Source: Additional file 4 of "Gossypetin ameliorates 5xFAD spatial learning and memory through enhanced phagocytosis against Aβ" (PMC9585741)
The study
The authors test whether gossypetin, a plant flavonoid, affects memory and amyloid-beta (Aβ) in 5xFAD mice, a model of Alzheimer's disease, and how microglia, the brain's resident immune cells, handle Aβ. They also use cultured microglia.

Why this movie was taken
It is the vehicle control of a live phagocytosis assay in the mouse microglial cell line BV2. Cells were kept in DMSO, without gossypetin, for 24 h; the medium was then replaced with one containing 250 nM recombinant 488-tagged Aβ (preincubated for 24 h). A companion movie shows cells given gossypetin. The authors describe the tag as fluorescing only when Aβ has accumulated inside a cell. Confocal microscope; one image every 2 min for 1 h (31 frames). The panels are not labelled; they appear to be: top left, green 488-Aβ fluorescence; top right, transmitted light; bottom left, the two merged; bottom right, empty. Scale bars 100 µm.

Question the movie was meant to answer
In control BV2 cells, does the 488-Aβ signal change over the hour after it is added, how fast, how much, and where relative to the cells?

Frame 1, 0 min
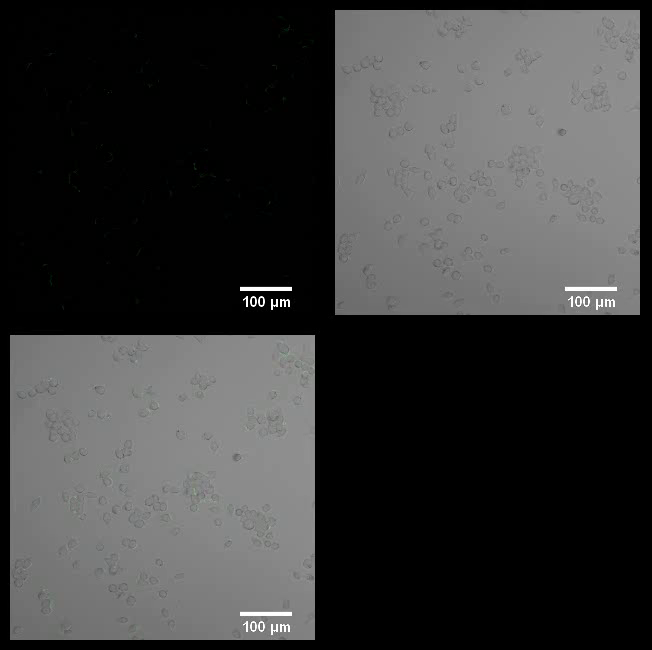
BV2 cells are an immortalised mouse microglial line that keeps much of the phagocytic machinery of brain microglia. In microglia generally, surface receptors such as CD36, other scavenger receptors and TREM2 bind Aβ. Actin-driven membrane then engulfs larger aggregates, while soluble species enter by endocytosis or macropinocytosis, and the cargo moves on to lysosomes. The 24 h preincubation probably let the peptide assemble into oligomers or fibrils, so several routes may operate. These cells have had only DMSO, so the hour should report their baseline Aβ handling, against which gossypetin is compared.

At the start, the cells have accumulated little detectable Aβ: 488 signal is limited to faint specks and short, thin arcs, many along cell margins, with slightly more in a few clusters, including the central one. If the tag lights up only inside cells, these are the first internalised Aβ, taken up before imaging began; peptide held at the membrane, or autofluorescence, could look similar at this resolution. The medium is dark, as expected for unaccumulated tag or for dilute peptide. Most cells are rounded, singly or in clumps, and a few are spindle-shaped, a common mix for loosely adherent BV2 cultures. One frame cannot show uptake; a rise in cell-associated signal would.

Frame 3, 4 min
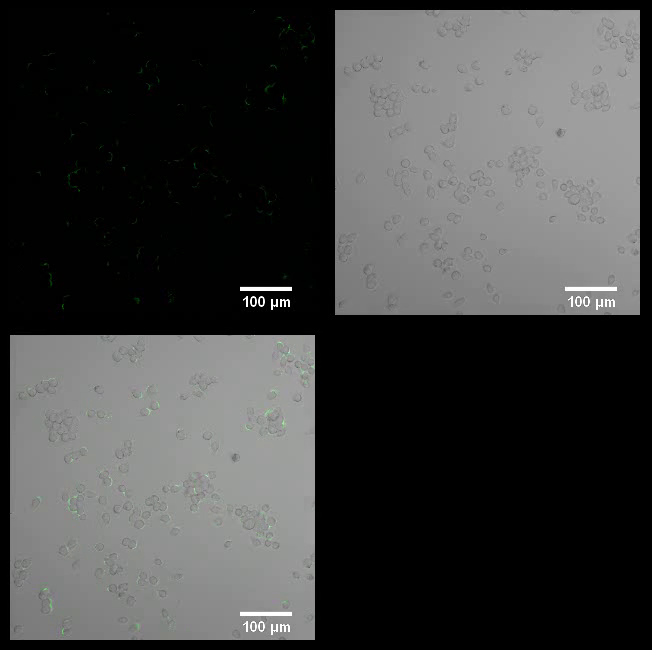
The BV2 cells are now gathering Aβ, and without any visible lag: 488 signal at their margins rises from 0 to 2 min and again by 4 min, as faint specks become brighter, longer arcs. The medium stays dark, so Aβ is being concentrated at the cells. This steady gain makes autofluorescence, which I raised earlier, an unlikely main source, although a slight focus shift could add to it.

The arcs follow cell edges, often the free, medium-facing sides of clusters, while cell interiors remain mostly dark. That fits Aβ caught by surface receptors or held in early endosomes just under the membrane, before delivery to deeper lysosomes. If bound peptide can fluoresce, the arcs may be mostly binding rather than uptake. Cells differ: some clusters are clearly edged with Aβ while one large, compact clump stays almost dark, perhaps through differing receptor levels or access to peptide. Cell shapes barely change, and no phagocytic cups are resolved.

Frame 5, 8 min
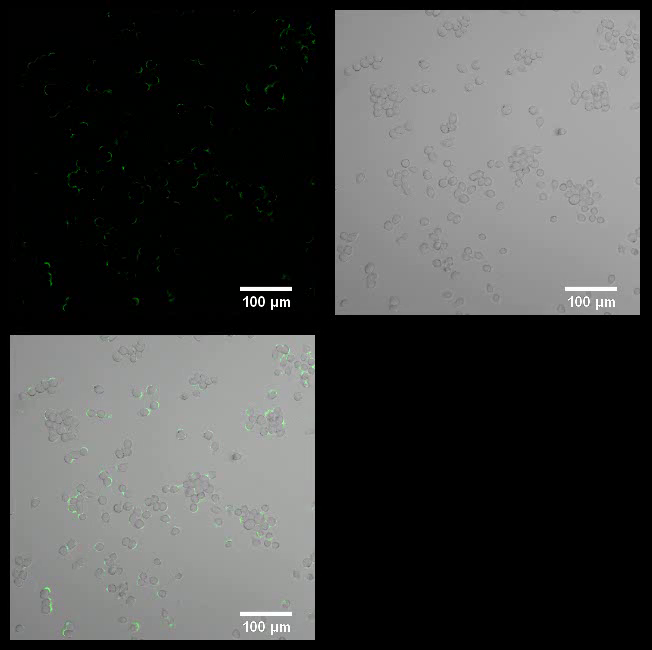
The BV2 cells keep adding Aβ to their edges, and more of them now take part. Total cell-associated 488 signal roughly doubles from 4 to 8 min, the steepest gain so far. Arcs already present at 4 min brighten and lengthen in place, while several cells that were almost unmarked, including two isolated rounded ones above the central cluster, gain faint rims. Binding or uptake capacity is therefore not yet saturated.

Interiors remain mostly dark. In other cells, endocytosed cargo typically becomes punctate and moves inward over minutes to tens of minutes. Persistent, fairly smooth arcs therefore suggest that Aβ arrives at the membrane or cortex faster than it is carried deeper, and they keep surface-bound peptide a serious possibility. Many arcs cover only part of a cell's edge, perhaps because of receptor clustering or uneven access.

The large compact clump lags but is not inert: the first faint Aβ edging appears on its outer cells by 6 to 8 min. A solitary spindle-shaped cell near the left edge goes the other way and loses about half of its faint rim. A shift of its labelled edge out of focus, or loss of weakly held peptide, could explain this.

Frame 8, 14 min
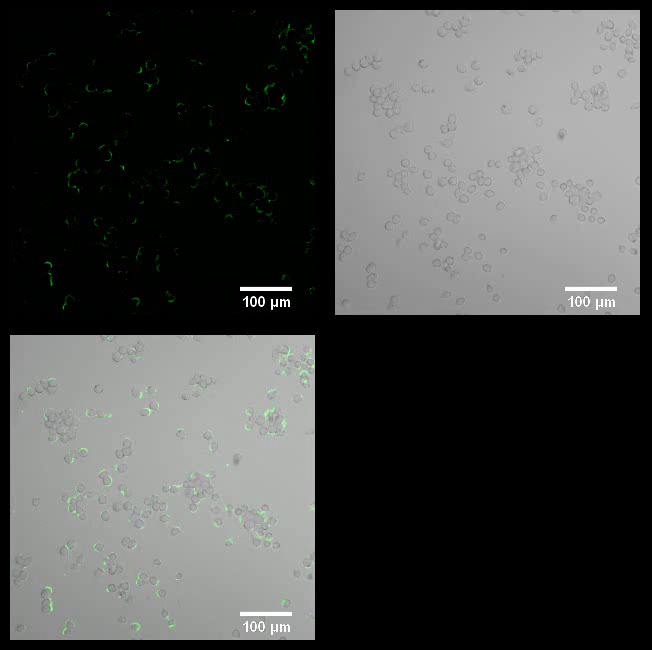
The BV2 cells go on accumulating Aβ at their edges: total cell-associated 488 signal rises by about half from 8 to 14 min, on early and late cells alike. The brightest early arcs, such as those on the short column of cells near the lower left, still gain about a third, so their sites are not yet full. Weaker rims grow faster in proportion, notably on the cluster right of centre and on scattered cells below the central cluster.

The large compact clump roughly doubles its faint edging, still on its outer cells. So its cells are not simply unable to take Aβ; limited access or fewer receptors probably delayed them, and cell-cell contacts may shield its interior.

The solitary cell near the left edge shortens from a spindle toward a round shape and carries almost no Aβ by 10 to 14 min. Its partial rim may have come loose or left the focal plane as it rounded.

Interiors remain dark. The lone dark cell now proves to be a dark body attached to a paler round cell, and the body swings around it between 8 and 14 min. Beside it, from 10 min, a 488-bright particle drifts about 14 µm in 4 min through cell-free medium. If that is an Aβ aggregate rather than autofluorescent debris, the tag shines outside cells, and fluorescence alone does not prove internalisation.

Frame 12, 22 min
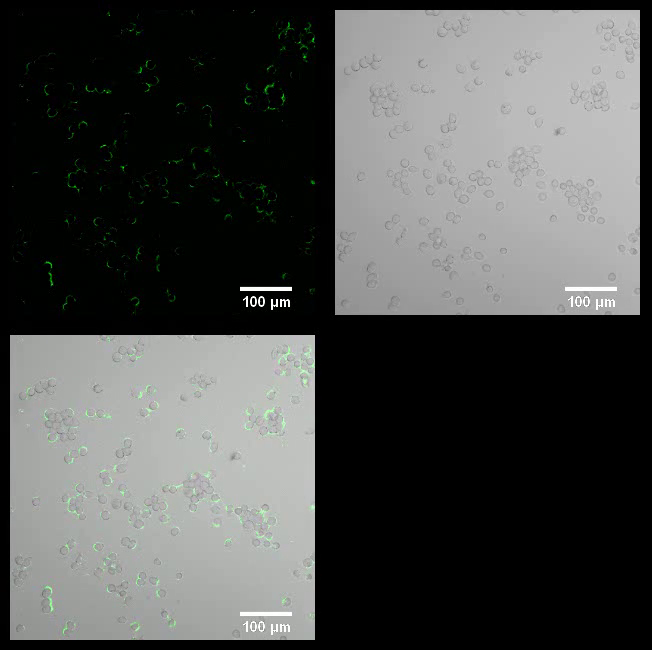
The BV2 cells are still adding Aβ at nearly the pace of the previous minutes: total cell-associated 488 signal rises by about half again from 14 to 22 min. Late cells contribute strongly. The large compact clump more than doubles its signal and now carries distinct arcs on several outer cells, including a nearly complete rim on one at its lower edge. Rims also strengthen on the two isolated cells above the central cluster. The strongest early arcs have not stopped either: those on the lower-left column gain about 40%, by brightening and broadening. Capture sites on the first-marked cells are therefore still filling, and free peptide is evidently still available.

The clump's interior stays mostly dark while its medium-facing cells fill in, although the first faint marks appear between cells on its right side. Slow penetration of peptide into the clump fits this better than an inability to take Aβ.

After more than 20 min, signal remains peripheral. Slow trafficking, or quenching and degradation in lysosomes, could explain this, but so could Aβ held at the surface; vesicles much smaller than a cell would not be resolved here. The 488-bright particle drifts past the dark body and on to its other side, touching no cell, as a free extracellular aggregate would.

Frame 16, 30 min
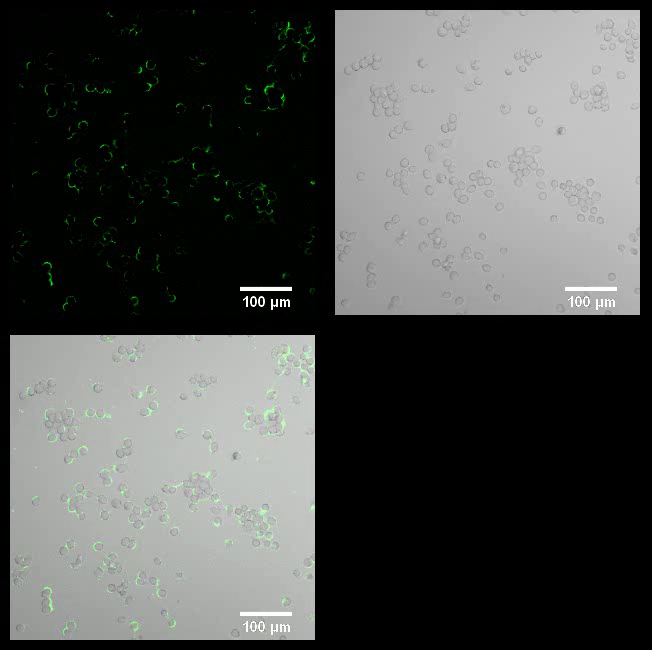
The BV2 cells continue to gather Aβ, now more slowly: total cell-associated 488 signal rises by about a quarter from 22 to 30 min. The slowing is clearest where Aβ arrived first. Arcs on the lower-left column gain only about a tenth, whereas the clusters right of centre and toward the upper right, and the large compact clump, gain roughly a quarter to a third. Aβ thickens along the upper margin of the compact cluster toward the upper right, and some fuller rims lie beside neighbouring cells, so contact does not exclude peptide everywhere. The two isolated cells above the central cluster also gain slightly.

This pattern suggests that the earliest sites are nearing capacity, or are balanced by removal, while less accessible or later-marked membrane still fills. General depletion of peptide would slow all cells together, so it fits less well. Interiors remain dark after half an hour, so delivery to deep lysosomes is still not evident.

By 28 to 30 min a faint Aβ-marked strand links the upper-right group to the cell below it. It may be a thin process, a retraction fibre, or aggregate stretched between cells. The dark body swings back over its pale partner, so the pair again looks like one compact cell, without a clear Aβ rim.

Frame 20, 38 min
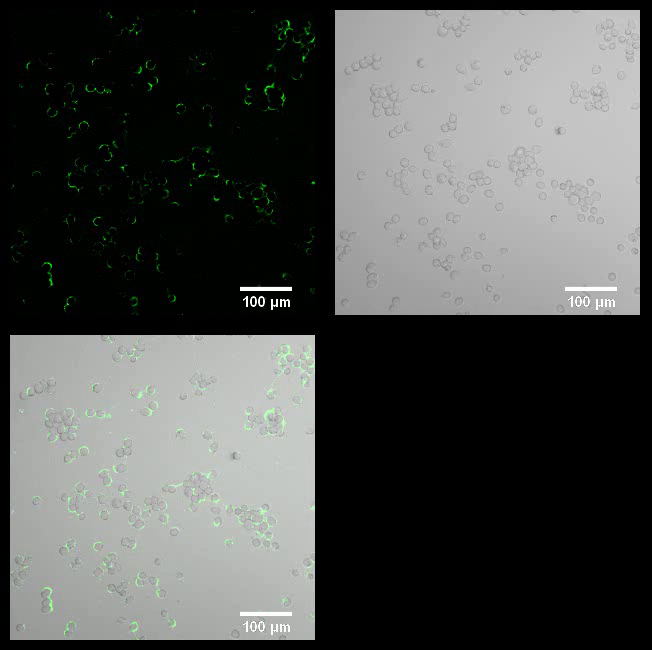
The BV2 cells are still accumulating Aβ, at a slower pace: total cell-associated 488 signal rises by about 15% from 30 to 38 min. Aβ is retained at the edges that first captured it, which now barely brighten, and the gain comes mainly from new stretches of membrane and weakly marked cells. The central cluster and the large compact clump each gain about a third, and the small cluster near the top gains faint edging. The solitary cell near the left edge now shows a curved rim. Free peptide therefore remains, which argues against complete depletion; early sites filling while others catch up, or a local balance with removal, fits better.

The faint Aβ-marked strand between the upper-right group and the cell below it persists and is clearest from about 34 min, still compatible with a thin process, a retraction fibre or stretched aggregate.

Of the two isolated cells above the central cluster, the left one gains a fuller arc while the right one dims at 38 min. A change in focus could do this, so it is not evidence of clearance. Cell interiors stay dark, leaving surface-held Aβ and uptake unresolved.

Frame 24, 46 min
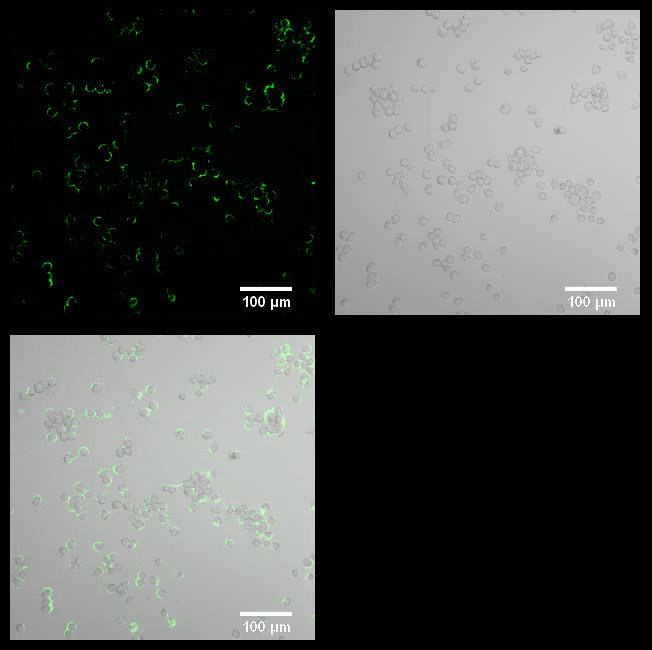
The BV2 cells keep gaining Aβ slowly, by about 12% in total cell-associated 488 signal from 38 to 46 min, a pace little below that of the previous minutes. The earliest arcs hold nearly steady. Rims fill out elsewhere: on two cells near the lower edge, on the small cluster near the top, and along the lower margin of the central cluster. Capture thus continues wherever membrane is not yet fully marked, while the first sites are probably near capacity or in balance with removal.

The dark body now sits beside its paler round partner, and by 46 min it carries a faint Aβ mark. It may be a dying cell or debris whose altered surface binds peptide.

Between 40 and 44 min a small 488-bright particle drifts about 50 µm through cell-free medium to the right of the central cluster, probably the one that earlier passed the dark body. It shines as brightly as many cell rims. If it is labelled Aβ rather than autofluorescent debris, the tag can fluoresce outside cells, which weakens reading the rims as internalised peptide. Cell interiors remain dark.

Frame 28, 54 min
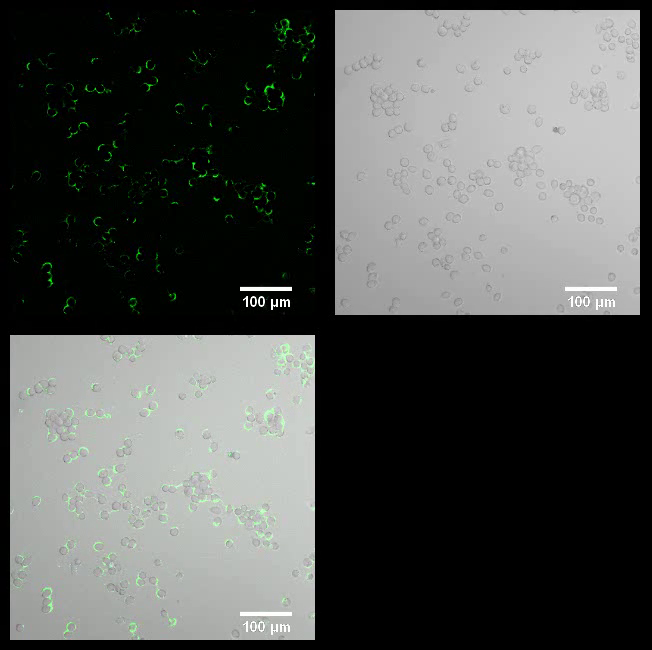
The BV2 cells are still adding Aβ, though the pace keeps falling: total cell-associated 488 signal rises by about 9% from 46 to 54 min. The earliest arcs, including those on the lower-left column, hold their place with little change in brightness. Edging along the lower margin of the central cluster becomes more continuous, and the large compact clump and the small cluster near the top gain further. On the right-hand of the two cells near the lower edge, the nearly complete rim opens into a shorter arc from about 50 min, but its total signal falls by less than a tenth. Turning of the cell or a change in focus explains this better than internalisation or release of Aβ.

The largest relative change is on the dark body beside the pale round cell, whose Aβ mark grows more than threefold by 54 min. If the body is a dying cell or debris, this is probably passive binding of peptide or capture of an aggregate, a reminder that signal can build up without phagocytosis.

With interiors still dark, the control cells show continued peripheral capture, without visible delivery inward.

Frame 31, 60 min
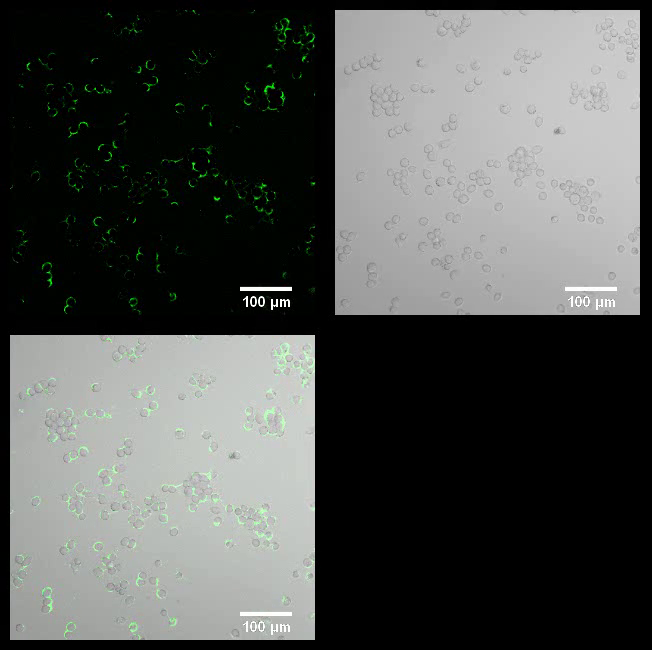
The control BV2 cells end the hour still gathering Aβ, but slowly: total cell-associated 488 signal rises by about 5% from 54 to 60 min, with no late surge. Arcs on the lower-left column and around the central cluster hold nearly constant, while the cluster right of centre still gains. The one clear loss is on the dark body beside the paler round cell, where the Aβ mark fades by 58 min and stays faint. Loosely attached peptide coming away, or a turn out of focus, would explain this better than clearance by a healthy cell.

Over the whole hour, Aβ builds up at cell margins without lag and with a gradually falling rate. Half of the final signal is present by 20 min, two thirds by 30 min, and the rate in the last minutes is about a third of the early rate. The earliest-marked membrane levels off from about 30 min, while newly marked membrane carries most of the later gain. Cell centres stay dark. Baseline handling therefore looks like sustained capture followed by retention at or just beneath the membrane, slowing probably because sites fill or removal catches up with arrival. The movie alone cannot separate bound from internalised Aβ; quenching external fluorescence or blocking endocytosis would.

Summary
BV2 microglial cells meet 488-tagged Aβ in the medium and concentrate it at their margins. In microglia generally, receptors such as CD36 and TREM2 promote Aβ uptake (PMC5593901), and endocytosis or phagocytosis carries it to lysosomes; this movie shows only the peripheral stage. At 0 min the cells carry faint specks and short arcs of Aβ, about 2% of the final signal. Aβ then builds up through the whole hour at a gradually falling rate: about a quarter of the final signal by 8 min, half by 20 min and two thirds by 30 min. The earliest-marked membrane levels off from about 30 min, while newly marked membrane, including outer cells of the large compact clump, carries most of the later gain. Early sites filling, or removal catching up with arrival, probably explains the slowing. Cell centres stay dark. Most cells stay in place, at least one spindle-shaped cell rounds up, and no phagocytic cups are resolved.

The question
Yes, the 488-Aβ signal rises in control cells, without visible lag and without reaching a plateau. Summed over the field, it rises by 2 to 3% of its final value per minute over the first 22 min, then slows to just under 1% per minute at the end. It still grows by nearly half between 30 and 60 min. The fluorescence panel is not saturated and the field drifts by less than 2 µm. Transmitted light brightens by about 40% up to 30 min, so illumination may add a little to the early gain, but it is nearly steady afterwards. Signal peaks at the cell edge throughout, often as partial arcs facing the medium, while cell centres and medium stay near background. At about 2 µm per pixel, small endosomes near the membrane cannot be separated from bound peptide, so the movie does not establish phagocytosis. A 488-bright particle drifting through cell-free medium suggests that the tag can shine outside cells, unless it is debris. The companion movie of gossypetin-treated cells also shows mainly rims; its summed signal is about twice as high at 60 min and levels off after about 44 min. It is one field, not matched for cell number, and starts higher.

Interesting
1. Aβ often marks only part of a cell's edge, and arcs on the lower-left column persist from 8 to 60 min, brightening until about 30 min and then holding nearly steady. This could mean receptor clustering or a stable cortical domain with limited capacity; uneven focus or access could also produce it. I am confident of the pattern, unsure of the cause. Z-stacks with CD36, TREM2 and actin labels would test it.

2. The large compact clump lags: it has about 10% of its final signal at 8 min, against about 24% for the whole field. Its outer cells then gain rims, with some marks later between cells inside. Slow peptide penetration is moderately likely; receptor differences remain possible. Dispersing the clumps, or adding an inert tracer of similar size, would separate these.

3. Aβ stays peripheral for an hour while the cells barely move. In another BV2 assay with Aβ oligomers, surface adhesion came first, internalisation was reported after 2 h, and most peptide was in lysosomes by 24 h (PMC11710528). So an hour may simply be too short, and much of the signal here may be bound peptide; slow trafficking in cool or poorly adherent cells is also possible. Trypan blue quenching, 4 °C controls, endocytosis inhibitors and lysosome labelling would discriminate.

